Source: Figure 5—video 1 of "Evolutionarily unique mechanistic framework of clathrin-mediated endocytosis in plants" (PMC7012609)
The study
The authors use electron microscopy and live imaging of Arabidopsis thaliana roots, hypocotyls and protoplasts to describe how clathrin-coated vesicles form and what happens to them afterwards, and to test what part actin plays.

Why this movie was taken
It belongs to the part on actin, early endosomes and vesicles near the plasma membrane. It shows a small area of a hypocotyl epidermal cell by dual-channel TIRF microscopy, which lights only about the outermost 100 nm. The paper's hypocotyls are 3-day-old, dark-grown seedlings; no drug treatment is stated for this movie. ABD2-GFP (green) labels actin filaments. CLC2-mKO (red) labels clathrin light chain 2; in the paper small clathrin spots are endocytic sites or vesicles, and larger ones are early endosome/trans-Golgi network (EE/TGN). One merged panel: the red box marks an EE/TGN, the arrow a clathrin-coated vesicle. The printed clock is in seconds, 0.0 to 24.5, with steps of about 0.5 s inferred from the frame count. Scale bar 1.5 µm.

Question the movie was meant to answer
How do the boxed structure and the arrowed vesicle behave over time, relative to the actin filaments and to each other?

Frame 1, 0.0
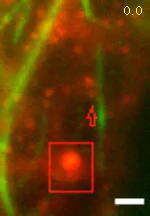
The cortex of this hypocotyl epidermal cell is a thin cytoplasmic layer where endocytosis, early endosomes and actin share the same 100 nm or so beneath the plasma membrane. Clathrin triskelia, each carrying light chains such as CLC2, assemble on the membrane into coats that bud off cargo-filled vesicles. In plants these vesicles are delivered to the EE/TGN, which sorts cargo for recycling or the vacuole and bears clathrin of its own. Actin bundles are tracks for myosin-driven organelle movement; whether freed vesicles also need them is what the movie can probe.

At time zero, ABD2-GFP shows a thick, probably multi-filament bundle running along one side and a thinner strand, brightest along one stretch, on the other. The boxed EE/TGN, about 1 µm across and rich in CLC2, lies between them, over 1 µm from the thin strand and touching no clearly resolved filament, though fainter or deeper actin could be missed. The arrow points toward small clathrin spots within about 0.5 µm of the thin strand, so the marked vesicle starts close to actin. Other spots lie both beside bundles and in actin-poor cortex. One frame cannot separate membrane-attached coats from free vesicles, or proximity from attachment; motion must do that.

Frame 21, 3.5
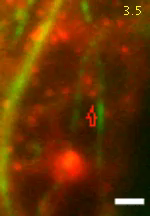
The cell remodels its fine cortical actin within seconds, while the EE/TGN and most clathrin spots hardly move. The thick bundle persists, but a thin strand emerges between the arrowed spot and the mid-cortex from about 1.5 s and is longer by 3.5 s. Another, beside the EE/TGN, fades to a short curl. The new signal could be polymerisation, or existing filaments swinging into the thin illuminated layer, which ABD2-GFP cannot distinguish.

From about 2.0-2.5 s a faint strand also reaches the EE/TGN's lower edge, so the organelle no longer looks isolated from actin, though overlap does not prove attachment. Its CLC2-rich core shifts by no more than about 0.2 µm. At 3.5 s clathrin looks broader and brighter everywhere, in the EE/TGN, the small spots and the empty cortex alike, by roughly a fifth, while ABD2-GFP does not change. A change so uniform comes from the imaging of that channel, not from clathrin recruitment or movement of the compartment.

The arrowed spot stays put beside its strand, as a membrane-attached coat or tethered vesicle would; proximity to actin has not yet produced transport.

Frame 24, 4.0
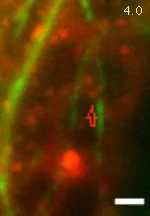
The EE/TGN stays where it was, a compact body about 1 µm across, and shows no real change in its clathrin over this half second. The CLC2 signal of the organelle, the patch beside the thick bundle, the small spots and the empty cortex all fall back together to their level before 3.5 s, while ABD2-GFP keeps its brightness. The brief rise was therefore a shift of the whole channel, and neither it nor this fall reports clathrin recruitment, vesicle uncoating or an organelle moving toward or away from the membrane.

Fine actin does change: the mid-cortex strand moves slightly away from the arrowed spot, and the curl becomes a faint streak. Such sideways movement favours filaments swinging over growth alone, though ABD2-GFP cannot exclude turnover. The strand beneath the EE/TGN still meets its lower edge without visibly pulling it.

The arrowed clathrin spot holds its place beside its strand, so it is still not being transported.

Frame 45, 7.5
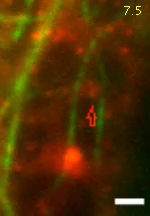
The cell now links the EE/TGN to a long actin strand. Between 4.0 and 5.0 s the fragmented mid-cortex strand becomes nearly continuous, from the upper cortex to the top of the EE/TGN, and it persists to 7.5 s. Together with the strand at the lower edge, it probably forms one filament or thin bundle passing beside or behind the organelle. Lengthening by over 1 µm within a second could be rapid polymerisation, but existing actin coming into the illuminated layer fits equally well. The thick bundle's lower part also swings inward.

Contact has not yet brought sustained transport: the EE/TGN's CLC2-rich core shifts only about 0.2 µm up the strand, mostly after 5.5 s, which could be the start of directed movement or mere jostling.

The arrowed clathrin spot and its upper neighbour hold position through 6.5 s, then blur into one patch by 7.5 s. That could mean the vesicle has loosened or the two have come closer; fusion or uncoating cannot be inferred.

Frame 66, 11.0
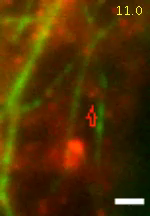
The EE/TGN elongates along its actin strand and resolves into two lobes, a bright upper one and a smaller lower one, distinct by 9.5 s. The upper lobe advances about 0.5 µm over the interval while the lower one largely stays put, then blurs and dims. The compartment is therefore being stretched or its parts are separating; scission cannot be claimed. Motor pulling on part of it is plausible, but about 0.15 µm/s is well below sustained actin-based transport (Golgi in tobacco leaf cells averaged about 0.7 µm/s, PMC8514473), and the strand beside it fades by 11.0 s, so tilting or cytoplasmic jostling remains possible.

From 9.5 s, new strands bridge from the bend of the thick bundle toward the mid-cortex strand, breaking into segments by 11.0 s; branching or existing filaments swinging into view would both fit.

The arrowed clathrin patch sharpens back to one compact spot near its original position, while its upper neighbour is no longer resolved. This weakens my suggestion that the vesicle had loosened: it remains untransported beside a strand that itself shows a gap.

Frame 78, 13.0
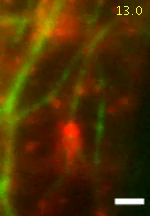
The EE/TGN now moves along actin in a way that fits motor-driven transport. The strand leading to its upper end becomes clearer again by 12.0 s. The organelle at first creeps, then its bright upper lobe jumps about 0.6-0.7 µm up the strand between 12.5 and 13.0 s. That is over 1 µm/s, within the range of myosin-driven movement in plant cells, though no motor is labelled. A small clathrin spot nearby stays put, arguing against a shift of the whole cortex. The lower part follows as a tapered tail, so drag on a deformable compartment now looks likelier than the separation I raised.

The bridging actin becomes a continuous link from the thick bundle to the mid-cortex strand by 12.5 s.

The arrow is gone after 11.5 s, and the clathrin it marked resolves into two small spots from 12.0 s. One stays on the side of the far strand. The other shifts toward the mid-cortex strand in two steps of about 0.3-0.4 µm and lies on it by 13.0 s, directly in the EE/TGN's path. If this is the arrowed vesicle, it reached the organelle's track before the organelle arrived; which of the two it is cannot be settled.

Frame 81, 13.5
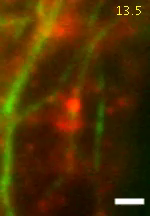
The EE/TGN accelerates along its actin strand and comes apart into distinct CLC2-positive parts. Its compact leading lobe advances about 1.3 µm in 0.5 s, roughly 2.5 µm/s, well within the range known for myosin-driven organelle movement in plant cells. The thin actin strand on the far side and a small clathrin spot toward the thick bundle hold position, so the whole cortex has not shifted; myosin pulling is the probable cause, though streaming could contribute.

A broad, dimmer part trails about 1 µm behind, with ABD2-GFP visible in the gap, and a faint patch remains lower on the same line. Separation, which I had just judged less likely than drag, is therefore open again, although a clathrin-poor or deeper membrane link could still join the parts.

The leading lobe now nearly touches the small clathrin spot on the strand ahead, possibly the formerly arrowed vesicle, which itself barely moves; this is proximity, not demonstrated fusion. Meanwhile the actin bridge from the thick bundle fades in its upper part.

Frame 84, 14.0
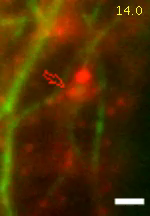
The EE/TGN keeps running along its actin strand, and its two main parts now travel together. The leading lobe advances about 1.6 µm in 0.5 s, a little over 3 µm/s, close to the 3.2 µm/s estimated for full-length Arabidopsis myosin XI-1 (PMC3437519). The dimmer trailing part goes slightly further, narrowing the gap between them to about 0.9 µm. Small clathrin spots beyond the far strand hold still, so myosin-driven transport remains the best explanation, with streaming as a possible contributor. The shared motion favours linked parts of one deformable compartment, though two bodies on one track could do the same. The faint clathrin patch lower down is left behind, so it was probably separate or has detached.

The track itself changes as the organelle passes: behind it, the lower mid-cortex strand bows across toward the far strand. Myosin pulling or turnover could do this.

The EE/TGN has now run over the small clathrin spot that lay on its strand, which is no longer resolved ahead of it. The other spot of that pair stays put at the organelle's far-strand side. The arrow returns on the opposite side, at the trailing part's flank, where CLC2 is locally brighter and the actin bridge ends. Its identity with the vesicle first marked is plausible but not shown, and tethering, pickup or fusion cannot be told from overlap.

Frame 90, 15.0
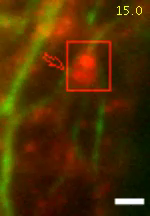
The EE/TGN slows but keeps moving along its actin strand, and it may now be carrying the arrowed vesicle with it. The leading lobe advances about 0.55 µm by 14.5 s (roughly 1 µm/s), then only about 0.25 µm by 15.0 s. The trailing part keeps pace and closes up slightly, which again favours one deformable compartment. ABD2-GFP still marks a strand at the leading tip, so the organelle has not run out of track; weaker motor engagement or cytoplasmic drag could explain the slowing.

The compact CLC2 spot at the trailing part's flank, beside the arrow, travels about 0.6 µm with it by 14.5 s and a further 0.3-0.4 µm by 15.0 s, when it is harder to separate. A collected vesicle would move like this, but so would a clathrin-rich domain of the EE/TGN itself. A small spot on the opposite flank is not carried along by 14.5 s, so passing contact alone does not collect every clathrin spot.

The bridge from the thick bundle weakens, though a faint segment still reaches the organelle's side. Behind the organelle the bowed strand stays, so the straight track has not been restored.

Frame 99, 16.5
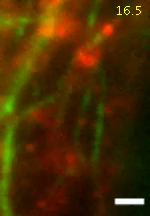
The EE/TGN resumes its run along actin and then comes apart into two CLC2-positive bodies. Both lobes advance about 0.7-0.8 µm by 15.5 s, then nearly pause to 16.0 s while ABD2-GFP stays visible at the leading tip. By 16.5 s the leading body has jumped about 1.1 µm further (roughly 2 µm/s), but the trailing part moves only about 0.1 µm, so their spacing doubles to about 1.9 µm, with an actin segment exposed between them.

This corrects my preference for one compartment moving together. Probably myosin pulls the leading part while the rest is held back or less well engaged, a plausible route to fission. A thin, clathrin-poor tubule could still join them, or they may always have been two bodies on one track.

The arrow disappears after 15.0 s, and no separate vesicle is resolved beside the trailing part. Docking or fusion would fit, but neither is shown. The actin bridge now ends short of the organelle, and short strands appear behind it, between the bridge and the bowed strand.

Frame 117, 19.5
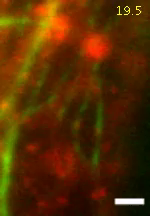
The EE/TGN-associated bodies now part company, and the one left behind almost stalls. At 17.0 s the trailing body stretches toward the leader, which slips back about 0.2 µm, so their edges nearly touch. By 17.5 s the leader has dimmed and moved about 1 µm sideways, away from its neighbour, and by 18.0 s it is gone. It probably left the illuminated layer, or possibly the imaged area; losing its whole clathrin coat within half a second is less likely. Such independent motion argues strongly against one compartment travelling together, but fission and two bodies sharing a track both remain possible.

The remaining body rounds up and creeps only about 0.7 µm over 3 s, although ABD2-GFP shows a strand from the far filament reaching its lower edge from 18.0 s and actin along its upper side. Actin contact alone therefore does not ensure fast transport; motors may be disengaged, or the body tethered. Below it, the cortex the organelle crossed fills with a fan of short, roughly parallel actin strands.

At 19.5 s clathrin brightens over the whole field, spots and empty cortex alike, while actin does not, so this says nothing about vesicle fusion. No separate arrowed vesicle is resolved.

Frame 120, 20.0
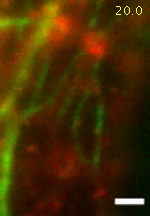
The remaining EE/TGN body stays almost stationary although fine actin now approaches it from several sides. ABD2-GFP shows a more continuous strand running from the bend of the thick bundle to the body's flank, the strand at its lower edge persists, and a short segment just beyond its upper end is clearer. The body shifts by no more than about 0.1 µm. This strengthens the view that available actin is not enough for transport: motors may be disengaged, pulls from different strands may oppose each other, or the body may be tethered.

Its CLC2 signal resolves into a compact bright spot with a dimmer part beside it, consistent with an uneven, multi-part compartment. The spot cannot be identified as the captured vesicle. Clathrin signal falls back across the whole field to its level before 19.5 s, so neither that brightening nor this dimming shows clathrin gain or loss, and the lower clathrin haze may make both the body's parts and the fine actin look better resolved.

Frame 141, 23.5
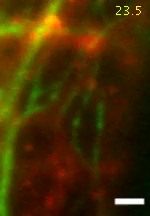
The remaining EE/TGN body stays parked, drifting only about 0.3-0.5 µm in 3.5 s while the actin around it is rearranged. The strand to its flank is broken up at 20.5 s, so the continuous link I noted at 20.0 was transient. Fine actin later clusters as short branches near the bend of the thick bundle. The oblique strand at the body's upper side, a continuation of the track it rode, had been weak and sharpens again from 21.0-21.5 s. From 22.5 s a separate strand extends from the thick bundle toward the body; it is clear by 23.0 s, and by 23.5 s it meets the oblique strand at the body's upper edge. The body has not yet followed either path, again suggesting that contact without productive motor engagement gives little transport.

The body is compact and bright at 21-22 s, then flattens and dims by 23.5 s. Clathrin beside the bundle stays bright, so this is probably a local tilt or retreat from the illuminated layer rather than general dimming; clathrin loss remains possible.

At 22.0 s a small CLC2 spot stands out on the strand below and stays within about 0.3 µm. It could be a vesicle, but cannot be identified as the arrowed one.

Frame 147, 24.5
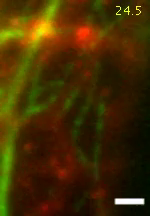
The remaining EE/TGN body starts moving again as the movie ends, along newly arrived actin. By 24.0 s it shifts about 0.25-0.4 µm up to the strand that had just linked the thick bundle to the oblique one, and by 24.5 s it goes about 0.4 µm along that strand toward the bundle, leaving the oblique strand it had been touching. Motor engagement on the new strand would explain this, but cytoplasmic drag or the strand itself moving could too. Its CLC2 signal rounds up and brightens while clathrin beside the bundle dims, so the flattening at 23.5 was more likely a reversible tilt or retreat than clathrin loss.

A small CLC2 spot on the strand below moves about 0.5 µm away from that strand's base, mostly by 24.0 s, keeping roughly 2 µm from the body while a neighbouring spot stays put. That suggests local shared transport or drag, not whole-cortex drift. Fine actin near the bend again rearranges.

Overall, the fast runs followed actin, but contact alone did not guarantee movement. Clathrin at the arrowed site stayed nearly in place until one spot shifted onto the track just before the EE/TGN ran over it. Collection by the moving EE/TGN is plausible; the vesicle's identity, and any fusion, remain unproven.

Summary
In this hypocotyl cell, clathrin-coated vesicles, an EE/TGN and a shifting actin network share a thin cortical layer. Known plant endocytosis delivers vesicles to the EE/TGN, myosins move organelles along actin, and actin inhibition halts early endosome movement (reviewed in PMC11361644). At 0.0 s the CLC2-rich EE/TGN touches no clearly resolved filament and stays nearly still. ABD2-GFP shows a faint strand at its lower edge by 2.0-2.5 s and a longer one reaching its top between 4.0 and 5.0 s, but only slow creep and stretching follow until 12.5 s. The compartment then runs along this strand at about 1-3 µm/s until 14.5 s, a speed that fits myosin-driven transport, though no motor is labelled. Between 13.5 and 14.0 s it runs over a small clathrin spot lying on the strand; a compact CLC2 spot on its flank then moves with it to 15.0 s. The run slows, resumes, and by 16.5 s two CLC2-positive bodies have spread about 1.9 µm apart. The leader disappears by 18.0 s, probably leaving the illuminated layer. The remaining body stays almost parked despite nearby actin, then moves 0.5-0.6 µm at 23.5-24.5 s, onto and along a strand that had just formed a link from the thick bundle. That bundle persists throughout, while the straight track bows aside after the run and a fan of short strands replaces it. Brief rises of clathrin signal at 3.5 and 19.5 s affect the whole field and are not biological.

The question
The movie answers partly. For the boxed EE/TGN it is fairly clear: the organelle gains an actin strand (by 5.0 s) and makes its fast run along it (12.5-14.5 s), although contact without fast transport is also common (5.0-12.5 and 18.0-23.5 s). The arrowed vesicle stays largely in place beside actin until about 11.5 s, so proximity alone did not move it. From 12.0 s its site resolves into two spots: one shifts about 0.4-0.7 µm onto the EE/TGN's track and is overrun by 14.0 s, the other stays beside the path and is not carried off by 14.5 s. At 14.0 s the arrow reappears on the organelle's opposite flank, where a clathrin spot travels with it. The travelling compartment therefore plausibly collects the vesicle, but identity is uncertain after 11.5 s, the travelling spot could be part of the EE/TGN, and fusion is unproven.

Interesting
1. The EE/TGN body stalls while touching actin, then moves within about a second of a new strand reaching it. Transport may be gated by motor engagement, filament polarity or tethering. I am confident of the stalls, not of the cause. Imaging labelled myosin XI with the EE/TGN, and comparing run and pause times in myosin XI mutants, would test this.

2. The EE/TGN-associated clathrin resolves into two bodies that move independently (16.5-18.0 s). Pulling along actin might split the compartment, but two bodies sharing a track are possible. I am confident of the independent motion and unsure of fission. A membrane marker such as VHA-a1, fast volumetric imaging and photobleaching of one body would show whether they are connected.

3. Fine actin links appear within about a second, one before the long run and one before the final movement. Filament growth is fast enough, since single filaments in dark-grown Arabidopsis hypocotyl cells elongate at about 1.6-1.8 µm/s (PMC13280191), but sideways swings into view occur too. I am moderately sure of the rearrangement, but its mechanism is open. Variable-angle TIRF with a second actin reporter, plus acute inhibition of polymerisation, could separate the two.

